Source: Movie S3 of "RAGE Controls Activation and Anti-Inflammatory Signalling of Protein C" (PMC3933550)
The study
The authors use intravital microscopy of the mouse cremaster muscle to ask whether RAGE, the receptor for advanced glycation end products, has a role in how protein C and activated protein C act on leukocytes during inflammation.

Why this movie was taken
It shows the control condition for the knockout. The mouse is RAGE−/− and received no protein C or activated protein C (controls were given saline). TNFα (500 ng) was injected into the scrotum 3 h before imaging to inflame the muscle. The exteriorized muscle was spread over a cover glass, superfused with buffered saline at 35°C and viewed through a 40× saline immersion objective. The image is a single grayscale view without a fluorescent marker. The venule is 24 µm in diameter; there is no scale bar. The printed clock runs from 11:52:08 to about 11:52:29, so about 21 s. In the paper, a leukocyte counts as adherent if it stays firmly attached for more than 30 s. Companion movies show wild-type and activated protein C-treated mice.

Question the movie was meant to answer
How do leukocytes behave at the wall of a TNFα-stimulated venule in a mouse lacking RAGE, and how many are adherent?

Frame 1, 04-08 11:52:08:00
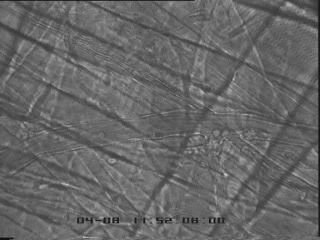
The system is a postcapillary venule in cremaster muscle, where blood leukocytes are recruited into inflamed tissue. Its endothelium appears as two fine refractile lines crossing between the striated muscle fibres, and the lengthwise streaks between them are probably red cells moving too fast to be resolved, so the vessel seems to be perfused.

In work on other inflamed venules, TNFα makes endothelium display P- and E-selectin, which catch leukocytes and let them roll, and ICAM-1, which β2 integrins on slowed leukocytes bind to arrest. RAGE has been reported as a further ligand for the integrin Mac-1. This mouse lacks RAGE, so any rolling or arrest must rely on the other molecules; with no protein C given, it sets the baseline for testing whether protein C needs RAGE.

Three hours after TNFα, round cells of leukocyte size, judged against the 24 µm lumen, lie at one wall, and a granular cell cluster lies just beside it. They could be attached inside, crossing, or already in the tissue; the larger granular profile could also be a resident cell such as a mast cell. Without a label, a still frame cannot separate rolling from adhesion, so the next frames must show which cells hold their place.

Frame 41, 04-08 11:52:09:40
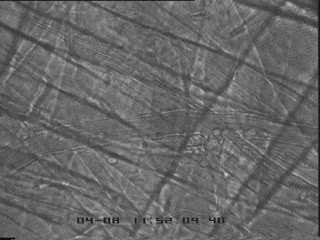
The leukocyte-sized cells at the inflamed wall are holding their place over about 1.4 s. The two neighbouring round cells keep their spacing and their position beside the granular cluster, apart from small shifts shared with the surrounding muscle. In TNFα-treated venules elsewhere, rolling at several µm/s would carry a cell roughly its own diameter in this time, and these move much less. If they are inside the lumen, integrins probably hold them to endothelial ligands such as ICAM-1, so stable attachment would not need RAGE. Cells outside the wall would look just as still, and 1.4 s is far short of the 30 s adhesion criterion.

At the fork where the venule begins, a faint round cell of about leukocyte size creeps 2 to 3 µm along one tributary, close to its side wall and toward the cluster. At about 2 µm/s it fits slow, selectin-supported rolling, and it shows that blood runs from the fork toward the cluster. Lengthwise streaks in the lumen fit continuing flow.

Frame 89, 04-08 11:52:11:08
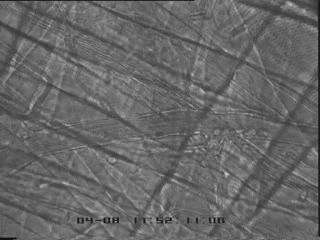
The leukocyte-sized cells beside the granular cluster still have not travelled along the venule, and about 3 s have now passed. TNFα-induced slow rolling on E-selectin is typically a few µm/s in other cremaster work, enough to carry an 8 µm cell about its own diameter or more in this time. These cells are therefore unlikely to be rolling, even slowly. If they are luminal, integrin bonds are probably resisting the shear without RAGE, but nothing yet excludes cells crossing the wall or already outside it. Transmigration takes minutes, so the lack of visible crossing is uninformative.

The faint round cell in the tributary at the fork gives a moving comparison in the same tissue: it advances about another 3 µm along the wall, so slow rolling and stationary holding occur in the same vessel system.

The wall-side cells lose their crisp outlines at the end without moving. Slight muscle movement through focus explains this better than cells spreading. Luminal streaks persist, consistent with flow.

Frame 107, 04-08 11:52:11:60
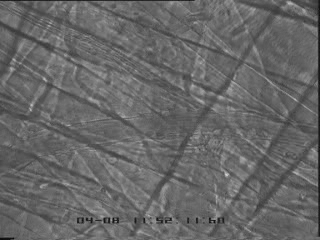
The leukocyte-sized cells along the inflamed wall keep their places for most of this half second, then fade as the focal plane leaves them. Five round profiles follow one another past the granular cluster and keep their order and spacing until just before the end, so their outlines had not gone for good. Both endothelial lines blur along with the cells, while fibres at another depth sharpen with little sideways movement. Refocusing or vertical muscle movement therefore explains the loss better than detachment.

The shared blur puts the row at about the depth of the vessel's side walls. Beyond the cluster the endothelial line passes on the tissue side of the two farthest cells, which places these probably inside the lumen, against the wall. For the two nearest the cluster the wall line is interrupted, so they could lie inside, within or just outside it. Half a second adds little to the case for integrin-mediated arrest without RAGE, and the slow roller in the tributary moves only about 1 µm in it. Some fine lines run past the vessel edge, so part of the streaking is probably overlying muscle.

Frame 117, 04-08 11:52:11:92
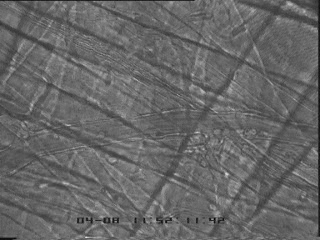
The leukocyte-sized cells were still in place all along: the row at the inflamed wall reappears in the same order and positions, within about 0.2 s, as both endothelial lines sharpen. New cells could hardly attach in that pattern so fast, so this supports the earlier fading as a focus change, not detachment. The cells have now held for nearly 4 s, which favours firm attachment over slow rolling, at least for those on the lumen side of the wall line. Integrins could provide that hold without RAGE, but the 30 s criterion is still far off.

With the wall in focus, much of the granular cluster lies on the tissue side of the endothelial line, and several rounded outlines within it extend away from the vessel. Emigrated leukocytes gathered around the venule would fit this, making a lone mast cell less likely, though resident cells remain possible. No cell crosses the wall here. The lumen stays finely streaked. The slow roller in the tributary would move well under 1 µm in this time, too little to register.

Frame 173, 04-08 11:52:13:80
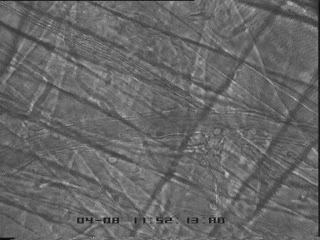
The leukocyte-sized cells along the inflamed wall stay put through another 1.9 s, bringing the hold to almost 6 s without net travel along the venule. In the same interval the faint round cell in the tributary at the fork advances about 3 µm along its wall, at somewhat under 2 µm/s. Slow rolling is therefore under way in this RAGE-deficient vessel system, and at that pace the row cells would already have shifted by about one cell width. Their order and spacing beside the granular cluster persist, so for those on the lumen side firm arrest is now the better reading. Integrin binding to endothelial ligands such as ICAM-1 probably supplies it without RAGE, and selectins probably support the rolling, though the 30 s test is not met.

The endothelial lines and the farther cells soften only at the end, again a focus change and not detachment. The granular cluster keeps its shape, but its largest rounded outline, close to the lumen's width, exceeds one leukocyte. Grouped emigrated cells or a resident cell therefore both remain plausible. No crossing can be seen.

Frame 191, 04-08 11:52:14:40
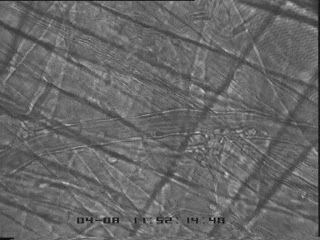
The venule's wall-side, leukocyte-sized cells are concentrated at one stretch just downstream of the granular cluster, not spread along the endothelium. As the vessel comes back into focus, both endothelial lines can be followed across much of the field; the opposite wall and the stretch upstream of the cluster look mostly smooth, although a few fixed round profiles also sit at the fork where the venule begins. The row itself reappears in the same order, so the hold is now about 6.4 s with no detachment seen. TNFα probably activates the whole endothelium, so the patchiness suggests a local difference in ligands, chemokines or flow, or cells already gathered outside the wall there. Neither source of attachment would need RAGE.

A small, low profile on the lumen side of the smooth stretch also keeps its place, and a spindle-shaped thickening of the wall lies nearby. The first could be a flattened adherent leukocyte or a bulging endothelial nucleus; the second is probably an endothelial or pericyte nucleus. The streaked lumen fits continued flow. The slow roller in the tributary moves only about 1 µm in this time.

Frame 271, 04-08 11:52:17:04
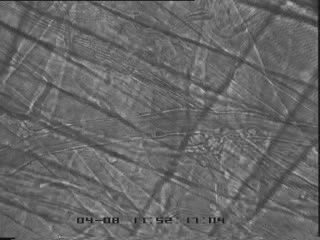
The inflamed vessel now shows leukocytes at different speeds. The row beside and beyond the granular cluster has held for about 9 s. Meanwhile the faint round cell in the tributary advances another 5 µm, at about 2 µm/s, and in the last second a brighter round cell appears behind it against the tributary's side wall. At about 15.2 to 15.7 s on the clock, a compact bright body also crosses part of the lumen at roughly 150 µm/s. That is far below the centreline speeds of about 2,800 µm/s reported for RAGE−/− venules (PMC3203087), so it is probably a leukocyte travelling near the wall, tethered briefly or not at all. Slow rolling and stable holding therefore both occur without RAGE, probably through selectins and integrins respectively.

The small, low profile on the lumen side of the smooth stretch stays put, fitting either a flattened adherent leukocyte or an endothelial nucleus. The granular cluster keeps its arrangement, with no crossing visible. Wavy bands outside the venule, beside the cluster and deeper in the muscle, change along narrow branching paths, as red cells streaming through a capillary network would.

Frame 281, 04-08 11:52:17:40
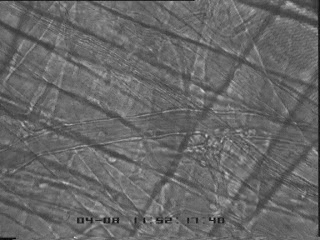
The inflamed venule keeps its leukocyte-sized cells in place as its wall returns to focus. The row past the granular cluster shows the same order and spacing, so the hold is now about 9.4 s with no detachment seen. In the tributary at the fork, the bright round cell that has just appeared stays close to the side wall behind the fainter roller. Neither moves more than about 1 µm in this interval of under 0.4 s, as slow rollers would, so the interval adds little.

The sharper endothelial lines again bound a mostly smooth stretch, where the low profile on the lumen side has not moved. Nearer the fork along that stretch, a faint round outline about 8 µm across becomes clearer within the lumen, off the wall line. It sits exactly where a paler version of it lay in the earlier frames, so the focus change has brought out a fixed body and not an arriving one. An adherent leukocyte on the upper or lower endothelium would fit, and 9 s without travel argues against rolling.

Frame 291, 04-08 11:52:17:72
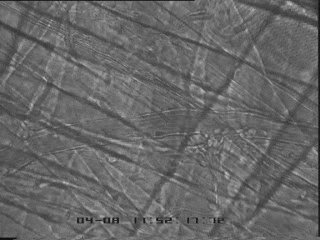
The inflamed venule still holds its leukocyte-sized cells beside and beyond the granular cluster, now for about 9.7 s. These 0.3 s add little to the case for RAGE-independent arrest, and the two slow rollers in the tributary move too little to measure.

The main event is in a capillary that crosses the venule obliquely and runs on the tissue side of the wall toward the cluster. Its contents turn from dark to pale as a boundary sweeps along it toward the cluster, most simply a train of red cells followed by a stretch of nearly cell-free plasma. The pale band overlies part of the smooth stretch of wall, which is why the endothelial line there seems to dissolve while the row stays sharp.

The faint round outline within the lumen lies close to the same band and is partly masked by it. This explains its fading without any movement, so rolling of that body is not supported. The low profile on the lumen side stays in place, either an adherent leukocyte or an endothelial nucleus.

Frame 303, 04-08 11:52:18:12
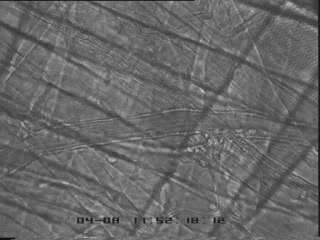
The inflamed venule still holds its leukocyte-sized cells at the stretch of wall beside and beyond the granular cluster, now for about 10 s, a third of the paper's adhesion criterion. No cell leaves or joins the row in these 0.4 s, so the interval adds little to the case for firm arrest without RAGE. The bright round cell in the tributary edges forward by under 1 µm, still against the wall.

In the capillary that crosses the venule, the pale, probably cell-poor plasma now fills the stretch leading toward the granular cluster and begins to clear from the part overlying the venule. As it clears, the endothelial lines there become distinct again, so that wall was intact throughout. It is again mostly smooth, which supports the local concentration of cells noted earlier. The low profile on its lumen side stays in place, still fitting a flattened adherent leukocyte or an endothelial nucleus.

The faint round outline within the lumen is again visible, weakly, at its old site, so it was masked and did not travel. Fine lengthwise streaks remain consistent with flow.

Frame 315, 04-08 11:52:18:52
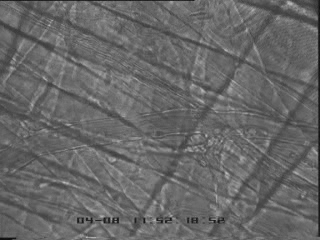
The inflamed venule keeps its leukocyte-sized cells in place for another 0.4 s, about 10.4 s in all, and no cell visibly joins, leaves or crosses the wall. So short an interval adds little to the case for firm arrest without RAGE. The bright round cell in the tributary creeps on by roughly half a micrometre along the wall, too little to give a rolling speed.

As the focus shifts, the row cells become rounder with darker centres, and a small ring at the tissue-side edge of the granular cluster gains a clear outline without moving. The ring is about the size of the row cells and lies well outside the endothelial line, so it could be an emigrated leukocyte. That modestly supports a group of cells around the venule, but a resident cell could look the same. The cluster's larger oval outline beside the wall remains unexplained.

In the crossing capillary, the trailing edge of the pale plasma gap sweeps toward the cluster at about 100 µm/s, with red cells packed behind it. The capillary is therefore perfused, and its blood moves in the same general direction as the venule's.

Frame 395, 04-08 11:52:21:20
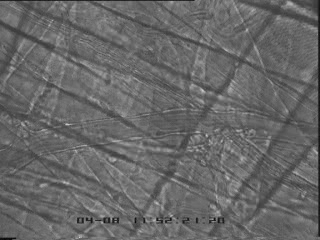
The bright round cell in the tributary rolls about 6 µm along the side wall in these 2.7 s, close to 2 µm/s, behind the fainter roller, which advances about 5 µm. Both head for the fork where the venule begins. Slow rolling therefore continues in this RAGE-deficient vessel, probably on E- and P-selectin, while the row beside and beyond the granular cluster stays put, now for about 13 s. The row cells' neighbours brighten or fade in place, a focus effect. For those on the lumen side, integrin-mediated arrest without RAGE remains the best reading, but the roughly 21 s clip cannot itself satisfy the 30 s criterion.

Late in the interval, a compact bright body crosses the lumen opposite the row at about 90 µm/s without stopping, probably a leukocyte carried near the vessel surface. Beside the cluster the crossing capillary turns pale again as a second plasma gap enters it behind a train of red cells. The low profile on the smooth wall and the ring on the tissue side of the cluster stay fixed, so their identities remain open.

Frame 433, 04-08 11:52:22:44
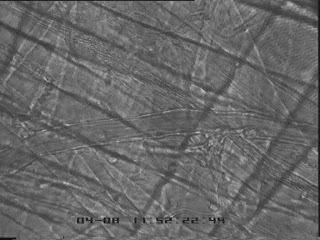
The bright leukocyte in the tributary speeds up to about 3.5 µm/s, moving some 4 to 5 µm along the wall toward the fork, as rollers do when selectin bonds break and re-form unevenly. The row beside and beyond the granular cluster stays fixed, now for just over 14 s, and no cell joins, leaves or crosses, which adds modestly to the case for RAGE-independent arrest of the luminal ones.

The crossing capillary slows sharply: single red cells can be followed in it at only about 20 µm/s, while the venule's lumen keeps flickering as flowing blood would. A brief plug downstream or a change in arteriolar supply could cause this; the movie does not show which.

The sharper wall shows the cluster's large body as an oval with mottled contents, pressed against the tissue side of the endothelium. Scaled to the 24 µm lumen, it is very roughly 18 by 12 µm, which suggests a resident perivascular cell such as a mast cell, although overlapping emigrated leukocytes are possible.

The faint round outline within the lumen is clear again at its old site, so it is fixed and not rolling.

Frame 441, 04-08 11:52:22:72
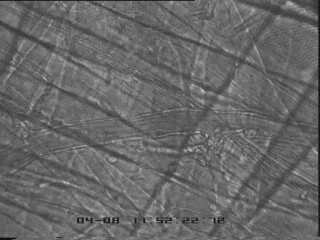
The inflamed venule keeps its leukocyte-sized cells at the wall, now for about 14.7 s. The clearest round cell past the granular cluster stays in position, and no cell visibly joins, leaves or crosses. The bright roller in the tributary advances about 1 µm, consistent with its earlier speed of 3 to 4 µm/s. This interval of under 0.3 s otherwise adds little to the case for RAGE-independent arrest.

The low profile on the lumen side of the smooth wall stays dark at its old site. It still fits a flattened adherent leukocyte or an endothelial nucleus. The large mottled oval keeps its shape against the outside of the wall, as a resident perivascular cell would, though its identity remains open.

The faint round outline within the lumen weakens but remains at the same place, as a body attached to the upper or lower endothelium would when focus shifts. The crossing capillary is still slow, with dark red cells beginning to replace the pale plasma on its way toward the cluster.

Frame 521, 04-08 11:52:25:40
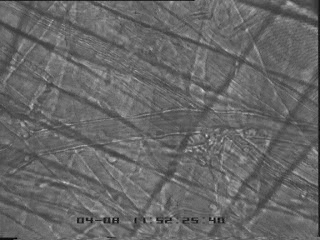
The bright leukocyte in the tributary now rolls at about 4.7 µm/s, covering some 12 µm in 2.7 s and closing on the fainter roller, which has slowed to under 1 µm/s near the fork. One cell speeding up as another slows fits selectin rolling with uneven integrin engagement, and the slower one may be approaching arrest; neither can use RAGE. The row beside and beyond the granular cluster has not moved for about 17.4 s, and several round outlines are clear again at their old sites. For the luminal ones, this strengthens firm, probably integrin-mediated arrest, though the 30 s criterion remains out of reach.

In the crossing capillary, red cells accelerate from tens of µm/s back to speeds too fast to follow, and the pale band beside the cluster darkens as they fill it. The band therefore reports capillary flow, which had nearly stalled and has resumed.

The mottled oval outside the wall and the ring at the cluster's tissue side stay fixed, as resident or already emigrated cells could. No cell visibly crosses the wall.

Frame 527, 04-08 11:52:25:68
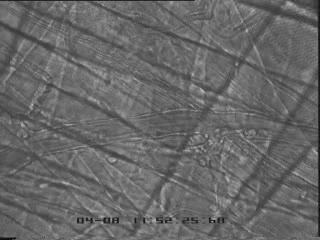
The inflamed venule keeps its leukocyte-sized cells at the wall, now for about 17.7 s, with none visibly joining, leaving or crossing. In the tributary the bright roller moves forward by roughly 1 to 2 µm, still beside the side wall and just behind the slower one. So short an interval otherwise adds little. The cells just past the granular cluster regain round, dark-rimmed outlines at their old sites, while the mottled oval outside the wall sharpens without moving, so refocusing explains the change better than any change in cell shape.

The low profile on the lumen side of the smooth wall darkens at its old site, again as a fixed body would, either a flattened adherent leukocyte or an endothelial nucleus. Well away from the venule, a pale curved body in the muscle changes in place. Its contents flicker from moment to moment like those of the capillaries, so it is probably a loop of a small perfused vessel, and it gives no evidence of leukocyte migration.

Lengthwise streaks still cross the lumen, consistent with flow.

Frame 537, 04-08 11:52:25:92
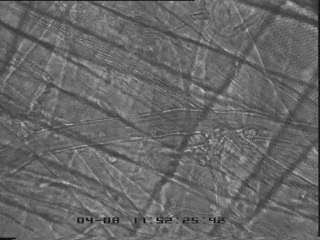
The bright leukocyte in the tributary moves about 3 µm along the wall in this fraction of a second, a brief surge above its earlier pace, and draws level with the slower roller. Rolling cells elsewhere often lurch like this when a bond fails before the next one forms. The leukocyte-sized cells at the venule wall, by contrast, have held for about 17.9 s, and none visibly joins, leaves or crosses. The interval is too short to add to the case for their RAGE-independent arrest. The cells past the granular cluster lose their crisp round outlines without changing place, while the mottled oval keeps its position against the outside of the wall. A small focus shift explains this better than spreading or degranulation.

On the lumen side of the smooth wall, a faint rounded outline becomes a little clearer beside the low profile. It shows no measurable travel, so it could be an attached leukocyte or part of the same fixed body. Fine lengthwise streaks remain in the lumen, consistent with continuing flow.

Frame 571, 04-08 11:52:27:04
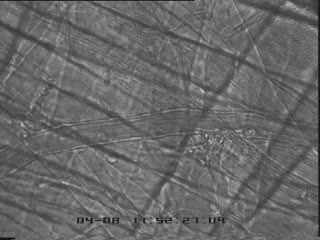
The bright leukocyte rolls about 5 µm in 1.1 s, a little over 4 µm/s, and passes the slower roller as both reach the fork where the venule begins. The slower one barely advances, so the two cells feel different degrees of adhesion, or different shear, on almost the same patch of wall. The row beside and beyond the granular cluster stays in place, now for about 19 s, with none visibly joining, leaving or crossing. Slow rolling at about 3 µm/s would have carried these cells some 57 µm, so for the luminal ones firm integrin-mediated arrest without RAGE remains the best reading. The hold is still short of 30 s.

Both endothelial lines sharpen at the end, and the low profile on the smooth wall pales in place, which fits refocusing better than detachment. The faint round outline within the lumen is clear again at the site it has kept since the start, so it is a fixed body, probably a leukocyte attached to the upper or lower endothelium. Lengthwise luminal streaks remain consistent with flow.

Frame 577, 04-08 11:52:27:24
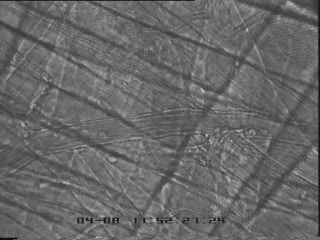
The inflamed venule still holds its leukocyte-sized cells at the wall, now for about 19.2 s. The round cell past the granular cluster keeps its place while outlines beside it change without travelling, so these 0.2 s add almost nothing to the case for RAGE-independent arrest. The bright roller at the fork moves on by 1 to 1.5 µm, just ahead of the slower one. The mottled oval's border sharpens against the outside of the wall as the endothelial line and muscle streaks change contrast, which fits a small focus shift.

The faint round outline within the lumen along the smooth stretch stays clear, about 8 µm across. It has not moved from its first position in 19 s, and a roller as slow as the ones at the fork would have left it. If it is a leukocyte, it is therefore attached to the upper or lower endothelium, and it joins the candidates for an adherent count. Lengthwise luminal streaks remain consistent with flow.

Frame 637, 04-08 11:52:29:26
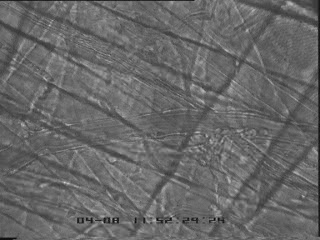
The bright leukocyte enters the venule proper by the end of the clip, rolling another 8 to 9 µm along its wall at about 4.3 µm/s, while the cell it passed lingers near the fork. It has rolled some 44 µm in 12 s, on average 3.7 µm/s, so slow rolling clearly occurs in this RAGE-deficient vessel, probably on selectins.

The leukocyte-sized cells at the wall hold to the end, just over 21 s, with none visibly detaching or crossing. For the luminal ones, firm, probably integrin-mediated arrest without RAGE is the best reading. About five profiles in the row, together with the fixed round body within the lumen, are candidates for an adherent count, but the clip is too short for the 30 s criterion, and the row cells nearest the cluster could lie outside the wall.

On the smooth wall, the low profile fades and returns at the same site. Its dark part is about 9 µm long, with a paler ring beside it; this fits an endothelial nucleus or a spread adherent leukocyte, perhaps with a second cell next to it.

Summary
TNFα-activated endothelium normally recruits leukocytes by selectin-mediated rolling, then arrests them through β2 integrins binding ligands such as ICAM-1. RAGE, a reported Mac-1 ligand that TNFα induces on cremaster venules (PMC3203087), is absent here, and no protein C was given. This movie shows both rolling and apparent arrest. In a tributary at the fork where the venule begins, a faint round cell creeps along the wall at about 2 µm/s from the start, then slows to under 1 µm/s after about 21 s on the clock. A brighter leukocyte appears at about 16:40, rolls along the same wall at 2 to 5 µm/s (average 3.7), passes the first at about 26:50 and enters the venule by the end, some 44 µm on. Compact bright bodies also cross the lumen at roughly 90 to 150 µm/s (15:20 to 15:70, about 19:80). Meanwhile about five leukocyte-sized round cells stay in a row at one stretch of wall, beside a granular cell cluster, for the whole 21 s. Cells fade and return at their old sites as the muscle moves through focus, so no detachment is shown, and no crossing is seen. Moment-to-moment flicker between the walls shows flow throughout.

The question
Leukocytes roll slowly and others hold still at the wall without RAGE. The candidates for an adherent count are about five cells in the row and one fixed round body within the lumen, about 8 µm across, seen at the same place from 08:00 to the end and clearest at 17:40, 22:44 and 27:04. The farthest row cells lie on the lumen side of the endothelial line; those nearest the cluster could be outside it. An exact number is not available because the 21 s clip cannot meet the 30 s criterion. In the wild-type companion, several round cells move in the lumen at any moment, but single venules of different size and focus cannot measure the effect of RAGE. In other work on 3 h TNFα venules, RAGE−/− mice had fewer adherent leukocytes than wild type (PMC3203087, PMC4024424). The protein C response is not tested here.

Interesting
First, two rollers on almost the same wall behave differently: one accelerates and passes while the other nearly stops. Integrin engagement may differ between them, or shear may vary at the fork. I am confident of the motion, not of its cause. Blocking LFA-1 or Mac-1 while tracking single cells and mapping flow would help.

Second, a capillary crosses the venule and runs on the tissue side of the wall to the granular cluster, where it may drain into the venule just upstream of the row. Plasma gaps pass along it at 17:60 to 18:50 and again from about 20:50; its red cells then slow to about 20 µm/s near 21:00 to 22:50 before recovering. Disturbed flow at such an inlet could favour arrest there. I am confident of the flow changes, less so of the junction. A plasma tracer with focal stacks would test it.

Third, a mottled oval, very roughly 18 by 12 µm, lies against the outside of the wall beside leukocyte-sized rings. Perivascular mast cells mark neutrophil exit hotspots in TNF-treated cremaster (PMC9672103), so this could be such a site, working without RAGE; a macrophage or overlapping emigrated leukocytes are alternatives. Confidence is low. Avidin, Ly6G and PECAM-1 labelling, imaged in depth from before TNFα, would show whether cells crossed there.

